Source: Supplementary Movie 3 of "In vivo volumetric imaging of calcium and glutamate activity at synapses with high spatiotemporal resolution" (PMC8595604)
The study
The authors develop an adaptive optics (AO) method for two-photon microscopy with a Bessel focus, a beam stretched along depth so that one 2D scan gives a projection of a whole volume. AO is meant to compensate for optical distortions caused by the sample. They test it in living mouse and zebrafish brains.

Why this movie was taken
It is the Bessel recording of spontaneous activity (no visual stimulus) in primary visual cortex of a head-fixed awake mouse, through a cranial window. Neurons sparsely express the calcium sensor GCaMP6s (grey, brighter when calcium rises), showing dendrites and dendritic spines. Left panel: Bessel without AO; right: the same volume with AO, at the same laser power by the methods. The microscope's own aberrations are corrected in both. Volume 128 × 100 × 60 µm, 190 to 250 µm below the brain surface, 2 volumes per second. Scale bar 10 µm. No clock is printed. The panels appear to be separate recordings, so events need not coincide; this and playback speed are not stated.

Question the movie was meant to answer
How do the structures and spontaneous calcium signals recorded with a Bessel focus compare without and with AO?

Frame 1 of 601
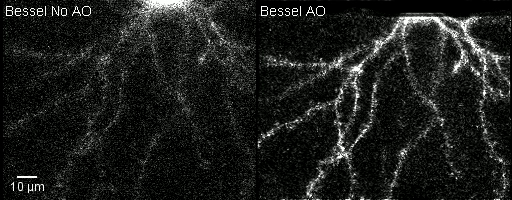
Several dendrites converge on a bright site at the edge of the field, probably the cell body of a layer 2/3 neuron, given the depth, and fan out through visual cortex. Their spines receive most of a pyramidal cell's excitatory synapses. In such neurons, calcium enters a spine through NMDA receptors and voltage-gated channels when its synapse is active, whereas somatic spikes travelling back into the dendrites open voltage-gated channels across much of the arbor. GCaMP6s reports both, rising over hundreds of milliseconds and decaying over a second or so, so two volumes per second can follow transients but not separate single spikes. With no visual stimulus, activity here would come from ongoing cortical input and the animal's internal state. The recording asks whether AO lets such signals be assigned to individual dendrites and spines.

At this moment the main branches are traceable with AO, with rough, beaded outlines, but individual spines are not secure through the noise. Without AO the same arbor is faint and blurred around a glowing origin. That difference need not mean different calcium, because aberration weakens and spreads signal. Branches that cross may lie at different depths. One frame cannot separate resting fluorescence from activity, so the neuron's state remains open.

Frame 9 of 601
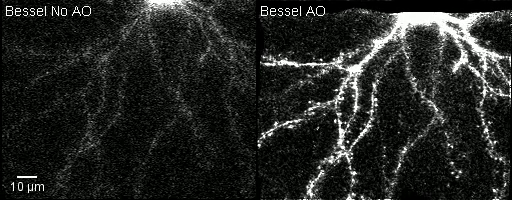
The neuron fired, probably in a burst of spikes, and the calcium signal then began to clear. In the AO recording, GCaMP6s brightens through every traced branch and the presumed cell body and peaks about two seconds in, then recedes over the next few frames. A rise shared by the whole arbor fits spikes travelling back into the dendrites and opening voltage-gated calcium channels better than scattered synaptic inputs. Branches keep their positions and the Bessel focus tolerates depth shifts, so movement is an unlikely cause.

The decline is uneven. The lower central branches have lost over four fifths of their gain and the upper central branch about 70%, while the left-hand dendrites still hold about half of theirs. Bright dots, probably spines, now line several shafts. Some may hold calcium from their own synaptic input, but saturation at the peak could have hidden them, so this order does not prove later spine activation.

Without AO, no comparable event appears; if the recordings are separate, this neuron may simply have been quiet then.

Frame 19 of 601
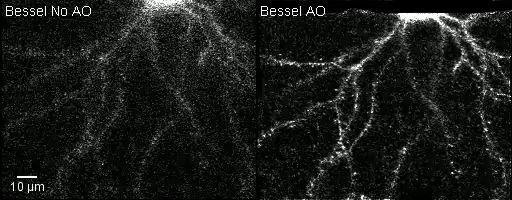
The neuron is clearing its calcium after the burst, with no sign of a second one. In the AO recording, GCaMP6s falls across the whole arbor, quickly at first and then more slowly, and the thick left-hand dendrite and its daughters now dim too. Pumps and exchangers are probably moving calcium out of the cytoplasm, while GCaMP6s releases it slowly and so stretches the decline. Every traced branch, not only the central ones, ends below its level in the opening frame, so either the movie began with calcium already raised or the burst is followed by a dip below the neuron's usual level.

Most spine-like dots dim along with their shafts, which favours calcium shared from back-propagating spikes over sustained input to single spines. The short stub near the presumed cell body stays brighter than the central branches, perhaps because it runs along depth and its signal stacks in the projection.

Without AO, the origin and several dendrites brighten slightly by the end, possibly the start of a calcium rise, but this is barely above the flicker.

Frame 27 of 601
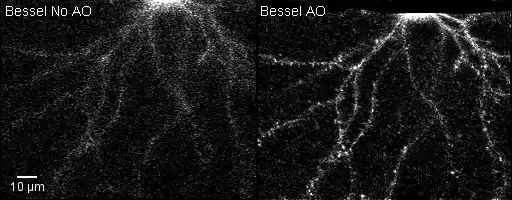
The neuron stays quiet, and its calcium settles below the level at which the movie began. Over these eight frames, about four seconds of recording at two volumes per second, the AO recording shows no shared rise across the arbor, and GCaMP6s dims only a little further before levelling off. Most shafts are now roughly 25 to 40% dimmer than in the opening frame. The fast part of clearance is therefore over. If the opening level was kept up by occasional spikes, the neuron has probably paused them after its burst; an opening frame caught with calcium already raised would look the same. What still outlines the branches is probably mostly the sensor's resting fluorescence, so a visible shaft need not be an active one.

The short stub near the presumed cell body stays bright at first, then looks weaker and broader at the end. Its signal may be fading, but a slight tissue shift or noise could do the same. Spine-like dots come and go between neighbouring frames, and none holds a rise its shaft lacks, so no spine can be called synaptically active.

Without AO, the possible calcium rise I noted earlier does not develop, so it was probably fluctuation.

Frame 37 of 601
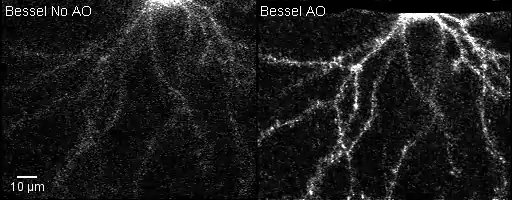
The neuron takes up a little calcium again across its whole arbor and regains most of the level at which the movie began. In the AO recording, the thick left dendrite, the branch point, the right-hand dendrites and the central branches all brighten over these five seconds, the dim central ones in proportion to the rest. This fits low-rate firing that resumes after the pause and sends a few spikes back into the dendrites. A slight step in the haze near the end occurs in both panels at once, so it belongs to the display and accounts for a small part of the rise.

On top of this, the short daughter dendrite below the left-hand branch point brightens, and a compact spot partway along it stands out at the end, perhaps a spine or a swelling of the shaft. Local synaptic input could raise calcium there, but a small tissue shift is also possible, because several branches look smeared. Whether the signal decays like a GCaMP6s transient would help decide.

The stub near the cell body sharpens and then broadens again, so its earlier change was probably movement or noise, not calcium clearance. Without AO, no rise stands out above the flicker.

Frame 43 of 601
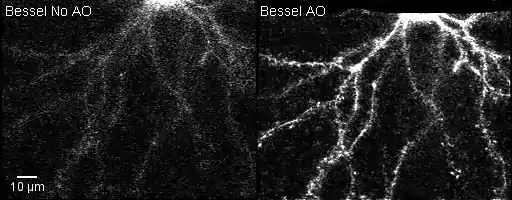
The neuron is firing again, probably with far fewer spikes than in the first burst. In the AO recording, GCaMP6s holds steady at first, then rises together in the presumed cell body, the left-hand, central and right-hand dendrites, and is still high at the end. Such a shared rise favours back-propagating spikes. The local spot on the short daughter dendrite fades before this rise, so I cannot link it to a lasting synaptic event.

The central branches start dim but gain about as much in proportion as the thick left dendrite, roughly half again, so the spikes' calcium signal probably reaches them too. The stub brightens as well as sharpens, so it probably shares the calcium rise, and movement alone no longer explains it.

Two sites stand out from their shafts: a compact spot at the upper end of the inner left dendrite, and a cluster of dots beside the dim far end of a central branch. Either could be spines receiving their own input on top of the shared rise, though noise remains possible.

Without AO, no matching rise appears.

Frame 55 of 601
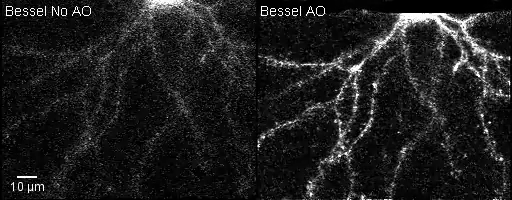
The neuron clears calcium from its second, weaker event, but not smoothly. In the AO recording, GCaMP6s falls across most of the arbor within about three seconds, then partly rebrightens, more strongly in the left-hand dendrites and more weakly in the central branches. A few more back-propagating spikes could explain this, but the tissue also shifts and the right-hand branches smear during the low phase, so motion may have exaggerated the dip. The stub blurs during the shift and then returns sharp and bright, so its brightness is a poor guide to calcium.

The dot cluster on the central branch fades within two frames, soon for GCaMP6s, which weakens the case for sustained synaptic input. The spot at the top of the inner left dendrite behaves differently. It dims with the arbor, then brightens again while the shaft beside it stays low, and is still bright at the end. It is a fixed structure, probably a spine or swelling, and local synaptic calcium is a reasonable explanation for this outlasting signal, although the tissue shift could also have moved it into better view.

Without AO, no transient stands out.

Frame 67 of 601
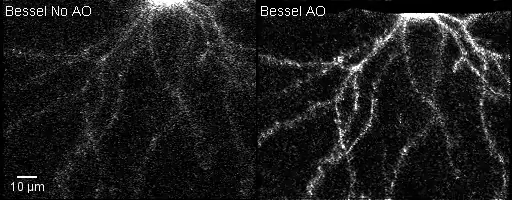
The neuron stays near rest, while the surrounding tissue moves slightly. In the AO recording, GCaMP6s dims a little further, brightens briefly about two-thirds of the way through, then falls again within about one second of recording. The bright phase comes when the stub and left-hand dendrites also sharpen, so movement explains it better than another burst. A small calcium rise under the motion is not excluded.

Different dendrites blur at different times: by the end, the left side branches look broad and diffuse while the long right-hand shaft is clear. Brain motion from breathing or body movement in the awake animal could do this, and may also have contributed to the earlier partial rebrightening.

The spot on the inner left dendrite no longer stands out at the end, so its signal was temporary, whether from local calcium or from its position.

Without AO, the cell body and every traced dendrite brighten together by about 20 to 50% some four seconds in and return to their earlier level within two seconds. A shared rise of this kind fits a few back-propagating spikes, so the neuron's activity can also be glimpsed there, though the signal is small.

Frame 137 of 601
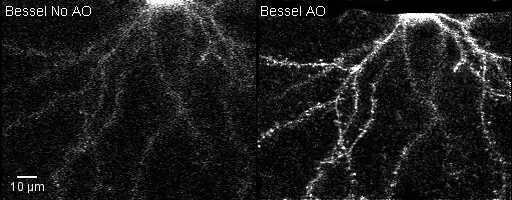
The neuron fires a clear burst in the recording without AO, the first seen there. About four seconds after the last note, GCaMP6s rises roughly threefold within one second in every traced branch and flares at the presumed cell body, so the whole arbor briefly becomes traceable. It loses about two-thirds of this gain in the next second and is nearly back within three. A rise shared by all branches favours back-propagating spikes. The AO recording shows nothing comparable at that moment, which supports separate recordings.

With AO, there is only a slight shared rise about three seconds later, and no burst follows. The left-hand dendrites end as sharp shafts lined with dots, probably spines held steady for a moment. A spot beside the right-hand shaft stays visible for most of about 10 s while the shaft stays dim; it could be a spine with repeated input, but it fades when the shaft shifts, so position matters.

Without AO, a compact spot near the far end of the central branch later stays bright for about four seconds, around three times its usual level, then vanishes. The branch beside it does not brighten and the tissue does not shift, so local calcium, as in a synaptically active spine, is the likeliest reading, though another cell's bouton is possible. The dot cluster seen with AO lies at the matching place.

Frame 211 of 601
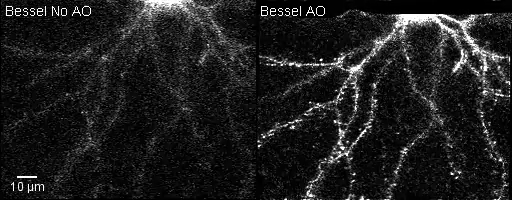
The neuron stays mostly quiet, then probably takes up a little calcium at the end. In the AO recording, GCaMP6s is lowest across the arbor about 4.5 s before the end. Over the last samples, the left branch point, right-hand dendrites and central branches then brighten together. The rise spans one blurred and one sharp moment, so motion alone explains it less well, and a few back-propagating spikes are plausible. It is still weak, and sampling every two seconds or so cannot show its onset.

The spot beside the right-hand shaft reappears in place over more than 30 s, vanishing now and then, which suggests a fixed spine or another cell's structure passing in and out of view and weakens my repeated-input idea. A spot at a bend in the central branch's left daughter also recurs, flaring about 2 s before the end; local input is possible, but one sample cannot show it.

Without AO, no transient is distinguishable.

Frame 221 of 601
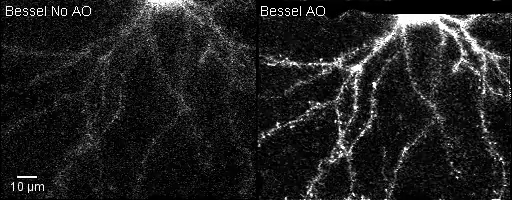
The neuron fires again, probably in a burst, and clears most of the calcium within this roughly five-second stretch. In the AO recording, GCaMP6s is already rising in the presumed cell body and every traced branch one second in, peaks at about three seconds, and is back near its starting level by the end. The branches hold their positions while all of them brighten, so motion cannot explain it, and back-propagating spikes are the best reading. The weak rise I noted last was possibly the start of this event.

The central branches brighten along their whole visible course, so the calcium signal reaches even these dim dendrites. They fade early, while the cell body and left branch point stay raised, perhaps because thin dendrites clear calcium faster, though display saturation would also hide the start of the fall at the brightest sites. The stub rises and falls with its parent branch, so it does share this signal. Saturation and haze at the peak hide any independent spine activity.

Without AO, no comparable rise appears.

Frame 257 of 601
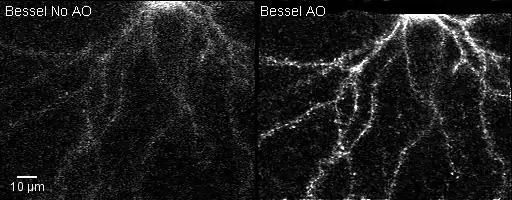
The neuron finishes clearing calcium from the burst, stays below its usual level for several seconds, then recovers. In the AO recording, GCaMP6s falls in the presumed cell body and every branch over the first 4 s and stays about a fifth below the usual level for roughly 6 s more, as it also did after the first burst. Low-rate firing that normally holds dendritic calcium up may pause after a burst; in layer 5 cortical neurons, calcium-activated potassium channels contribute to such a slow hyperpolarization (PMC7468258). This movie does not report the cause.

From about 10 s, the cell body, the left branch point and its daughters, and the right-hand dendrites brighten together and settle at about the level they had long before the burst. Resumed back-propagating spikes could do this, without a distinct new event. By the end, the upper central branch sharpens into a thin line, which fits tissue movement better than new calcium in that branch.

A spot on the left daughter shaft stands out in the same place at 9 and 12 s, then fades. It may be an active spine or a fixed one moving through focus.

Without AO, a faint shared brightening about a second before the end is the only candidate rise.

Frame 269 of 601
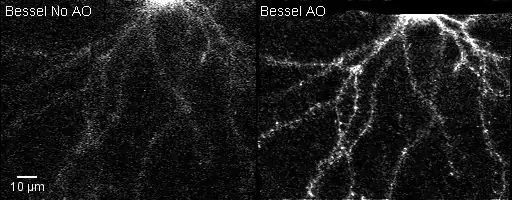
The neuron has no new burst in these six seconds, and calcium from the previous small rise is probably still easing. In the AO recording, the outer and inner left dendrites and the long right-hand shaft end somewhat dimmer, but they sharpen and blur along the way, so movement may account for part of this. The presumed cell body looks broader and brighter at the end while those dendrites fade, the opposite of a shared rise from back-propagating spikes; tissue motion bringing more of it into the field is likelier.

The upper central branch loses its thin line within about two seconds, supporting movement as the reason it sharpened earlier. The side branch off the right-hand shaft changes shape between samples one second apart, far too much for growth, and its dots do not last long enough to identify active spines. A spot at the bend of the central branch's left daughter is visible again, favouring a fixed structure.

Without AO, the origin brightens and dims repeatedly without its dendrites following, which again fits motion at the field edge.

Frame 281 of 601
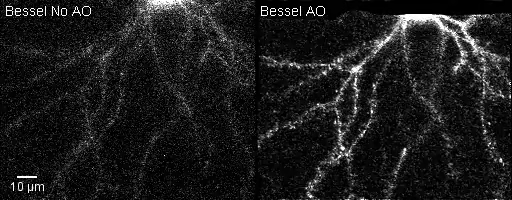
The neuron fires no clear new burst in the AO recording over these six seconds. GCaMP6s in the left-hand dendrites dips slightly midway and partly recovers, while the central branches blur and the long right-hand shaft thins, so tissue movement explains more than a shared calcium rise.

One local change deserves attention. The recurring spot at the bend of the central branch's left daughter stands out again over the last two seconds, then gives way to a bright stretch of shaft below it, while the shaft above stays faint. Synaptic input opening NMDA receptors and voltage-gated channels could raise calcium in one segment, but movement could also bring it into better focus, and a single sample cannot decide.

Without AO, every traced branch brightens together two seconds in, by roughly 40 to 110%, and is nearly back one second later. A small spike-driven transient is the likeliest cause: the rise is shared, the branches stay in place, and the stronger burst seen earlier without AO also lost most of its signal within about a second.

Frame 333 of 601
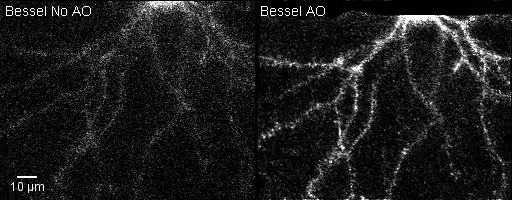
The neuron fires no clear burst in these 26 seconds. In the AO recording, GCaMP6s rises by nearly a fifth across the arbor over the first three seconds and eases over the next five, which a few back-propagating spikes could produce. It rises more modestly about 5 to 9 s before the end, when branches also broaden, so a few spikes or movement could explain that.

The left daughter of the central branch now carries even signal above and below its bend. Its isolated bright segment did not persist, which leaves brief local calcium possible but favours changing focus.

The dot cluster by the far end of the central branch stands out again for roughly 5 s while its shaft stays dim. The spot beside the right-hand shaft is visible in the same samples, so a shared shift into view seems likelier than two independently active spines, although common input is possible.

Without AO, the spot at the cluster's position flares twice, 11 s apart. The first flare lasts about a second and reaches about four times the spot's usual level, with no rise in the branch beside it and no tissue shift. Together with its earlier flare, this favours a fixed structure whose own calcium rises, such as a spine receiving input; no shared rise appears.

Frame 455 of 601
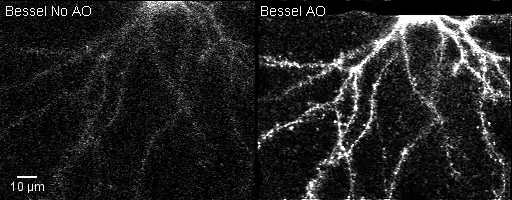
The neuron fires in both recordings, and with AO it goes from an unusually low calcium level into a new burst. Without AO, two shared rises about 10 s apart raise most or all branches one- to twofold within the first 16 s and fade in a second or two. In the first, the branches far from the cell body brighten one sample before the nearer ones; an image scanned line by line during the rise would show that order, so it need not mean the calcium started there.

In the AO recording, GCaMP6s rises about a quarter across the arbor 43 s in, then falls over about 10 s in every branch to less than half its usual level. The usual level is therefore probably held up by low-rate firing, which pauses here. Within the next 4 s the arbor recovers, and it is well above the usual level 2 s later. Blurred and sharp branches gain together, favouring back-propagating spikes over motion.

A spot beside the right-hand shaft persists while the shaft loses about half its signal, favouring a structure whose signal does not follow this neuron's spikes. The stub tip stays bright late in the fall, then blurs and fades.

Without AO, the spot near the cluster's position flares again for about 3 s while its branch stays dim, and another on the outer left daughter brightens repeatedly over about 30 s, sometimes alone. Local synaptic calcium is plausible at both.

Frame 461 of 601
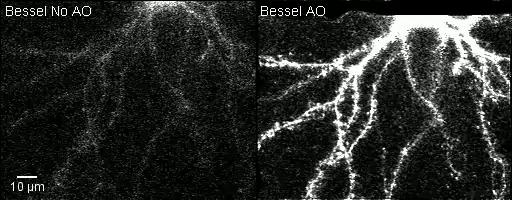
The neuron fires its strongest burst so far. In the AO recording, GCaMP6s jumps within about a second to display saturation in the presumed cell body and every traced branch, including the dim ends of the central branches, and stays there for about a second more. Back-propagating spikes opening calcium channels throughout the arbor could do this. By the end the average signal has fallen by about half but is still above where this stretch began, most clearly in the cell body and left-hand dendrites. The fall is fast for GCaMP6s, yet the burst seen earlier without AO fell even faster, so clearance can explain it.

A thin process beside the inner left dendrite brightens with the arbor and becomes almost continuous late in the bright phase, as it also brightened in the two earlier large bursts. It therefore probably belongs to this neuron, as a fine dendrite or its axon. Broadened shafts reflect saturation and haze, hiding their spines. Without AO, no matching rise appears.

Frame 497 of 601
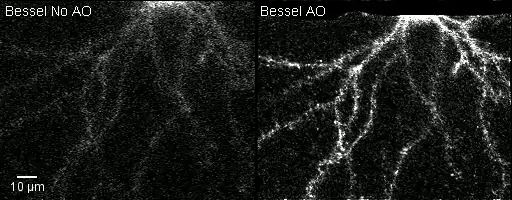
The neuron clears the calcium from its strong burst, dips well below its usual level, then recovers. In the AO recording, GCaMP6s falls steeply across the arbor and reaches its lowest level, about half the usual one, after 7 to 9 s. The steep, smooth fall fits pumps and exchangers removing calcium while the sensor unbinds it. A dip below the usual level has now followed each of the three large bursts, deepest after the largest, which suggests that ongoing firing pauses afterwards, although a similar dip also came just before this burst.

The cell body, left-hand, central and right-hand dendrites then brighten together and are back at about their usual level by 15 s, where they stay to the end. Back-propagating spikes that resume over several seconds probably drive this, so it need not be a separate burst, although background haze also rises somewhat. The upper central branch looks broad at the end, probably from tissue movement. The stub fades and recovers with its parent, consistent with shared calcium.

Without AO, no matching change appears.

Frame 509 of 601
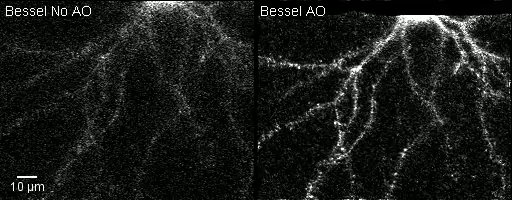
The neuron fires no new burst in these six seconds, and its calcium eases slightly from the level it has just regained. In the AO recording, GCaMP6s ends modestly lower in the left-hand dendrites, the stub and the long right-hand shaft, with no shared rise after the first second. The decline is shallow, so a few further spikes may be holding calcium up. The presumed cell body stays saturated on the display, hiding any change there.

Movement accounts for part of the dimming. The right-hand shaft blurs at the end just as the upper central branch narrows into a clear line, and the side branch off that shaft alternates between a thin line and a diffuse patch within a second.

The dot cluster by the far end of the central branch appears, vanishes and returns between samples one second apart, too fast for GCaMP6s to clear repeatedly. In this stretch that favours fixed structures shifting through view over active spines.

Without AO, the origin flares once without its dendrites following.

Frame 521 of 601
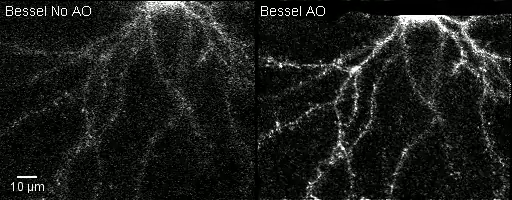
The neuron fires no clear new burst in the AO recording over these six seconds, and its calcium stays close to its usual level. GCaMP6s in the left branch point, the stub and the right-hand dendrites strengthens slightly about four seconds in, then eases by the end. A few back-propagating spikes could do this, but the stub also turns from a sharp tip to a diffuse one while the upper central branch thins, so movement probably contributes.

The dot cluster by the central branch's far end stays visible for about three seconds before fading, steadier than in my last note. Lingering calcium in spines becomes somewhat more plausible, though a fixed structure in stable view would look the same.

Without AO, the cell body and all traced dendrites brighten together by about 20 to 50% five seconds in and are easing by the end. A small spike-driven rise is the likeliest cause, as with the stronger shared rises seen there before, although the haze between branches also increases a little.

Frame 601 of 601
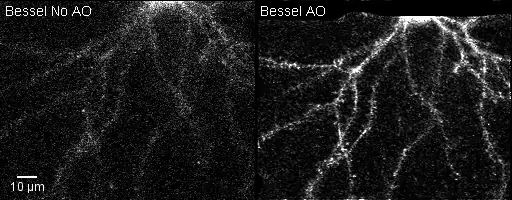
The neuron fires once more in the recording without AO, while the AO recording ends without a clear burst. Without AO, 10 s after the last note, GCaMP6s in the cell body and every traced dendrite rises by about 30 to 100% within a second and is gone within two, as a short run of back-propagating spikes could produce. In the AO recording, the cell body and main dendrites waver without a lasting shared rise, so calcium is probably steady, perhaps with occasional spikes. The stub tip sharpens, then fades late as the right-hand shaft broadens, which suggests movement.

With AO, the dim far daughter of the central branch becomes traceable as a shaft, with the recurring dots at its end. They therefore probably belong to this dendrite, as spines, swellings or a bend in depth. Without AO, a spot near that position flares for about a second at a time, 3 s before the shared rise and again about 12 s and 28 s after it, and is still visible at the end. Its branch does not brighten in these flares and the tissue does not shift, so local synaptic calcium in a spine is the likeliest reading; a bouton of another cell remains possible.

Across the movie, shared transients occur in both recordings, at different times, so the two panels cannot be compared event by event.

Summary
The movie follows dendrites converging on what is probably a layer 2/3 cell body in awake mouse visual cortex. Spikes travelling back from the soma probably open calcium channels along the arbor, while synapses can raise calcium in single spines; GCaMP6s reports both. Times assume one frame per volume.

With AO, the neuron showed three large arbor-wide transients, peaking at about 2 s, 108 s and 228–229 s (near frames 5, 217 and 457–459), the last strongest. Without AO it showed one clear burst at 37 s (frame 75), when every branch rose about threefold, and smaller shared rises at 136, 172, 182 and 270 s (frames 273, 345, 365, 541), with weaker ones near 31 and 259 s. Their spread with branches in place favours back-propagating spikes. None of the large events coincides between panels, which supports separate recordings. Most of the signal cleared within seconds, as pumps and exchangers would achieve. With AO, calcium fell below its usual level after each large burst and then recovered; smaller shared rises came near 21 s and 209 s. Brain movement also altered the signal slightly. No branch visibly grew or retracted.

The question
For structure, the answer is clear: AO makes the same arbor brighter and sharper, with thin branches and spine-like dots along shafts (frames 1, 43, 221, 455, 601), where without AO most branches are faint and grainy. On this display the resting shafts are about two to three times brighter with AO. For calcium, the movie answers only partly. Arbor-wide transients can be followed along individual branches with AO (frames 3–9, 213–221, 455–463), but they are also detectable without it (frames 75, 273, 365, 541), so AO is not required to see a burst. Because the recordings do not share events, the larger transients with AO may reflect more spikes as well as better focus, and the movie does not show how much AO improves detection. The clearest isolated spot flares actually occur without AO, where one spot is bright enough to stand out; with AO, candidate spine signals are harder to separate from motion and from their bright shafts.

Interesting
First, calcium with AO falls about a fifth below its usual level after the second burst, and to about half after the third; it also dips before the second and, deeply, before the third. Low-rate firing may sustain the usual level and pause around bursts, through calcium-activated potassium currents afterwards, as described in layer 5 cells (PMC7468258), or through changes in cortical state, which would better explain the dips beforehand. I am confident of the dips, unsure of the cause. Cell-attached recording with pupil and running measurements would test this.

Second, without AO a spot at the central branch's far end flares repeatedly (near frames 105–111, 297–299, 435–439, 535–537, 565–567 and 597) to about three to four times its usual level, for one to four seconds, while its branch stays dim and nothing moves. This is the best candidate for a synaptically active spine. Dots at the matching place also brighten in the bursts with AO, which favours the same neuron, but a bouton of another cell is not excluded. A glutamate sensor and a high-resolution depth stack could decide.

Third, every traced branch gains calcium in the large bursts, including the dim central ones and a thin process beside the inner left dendrite, which therefore probably belongs to this neuron. In slices, some layer 2/3 branches show little spike-evoked calcium while their sisters respond (PMC8979587); none of that kind is evident here, perhaps because these branches lie close to the soma or because the bursts were strong. Confidence is moderate, since saturation hides differences between branches. A wider display range and known spike numbers would test it.

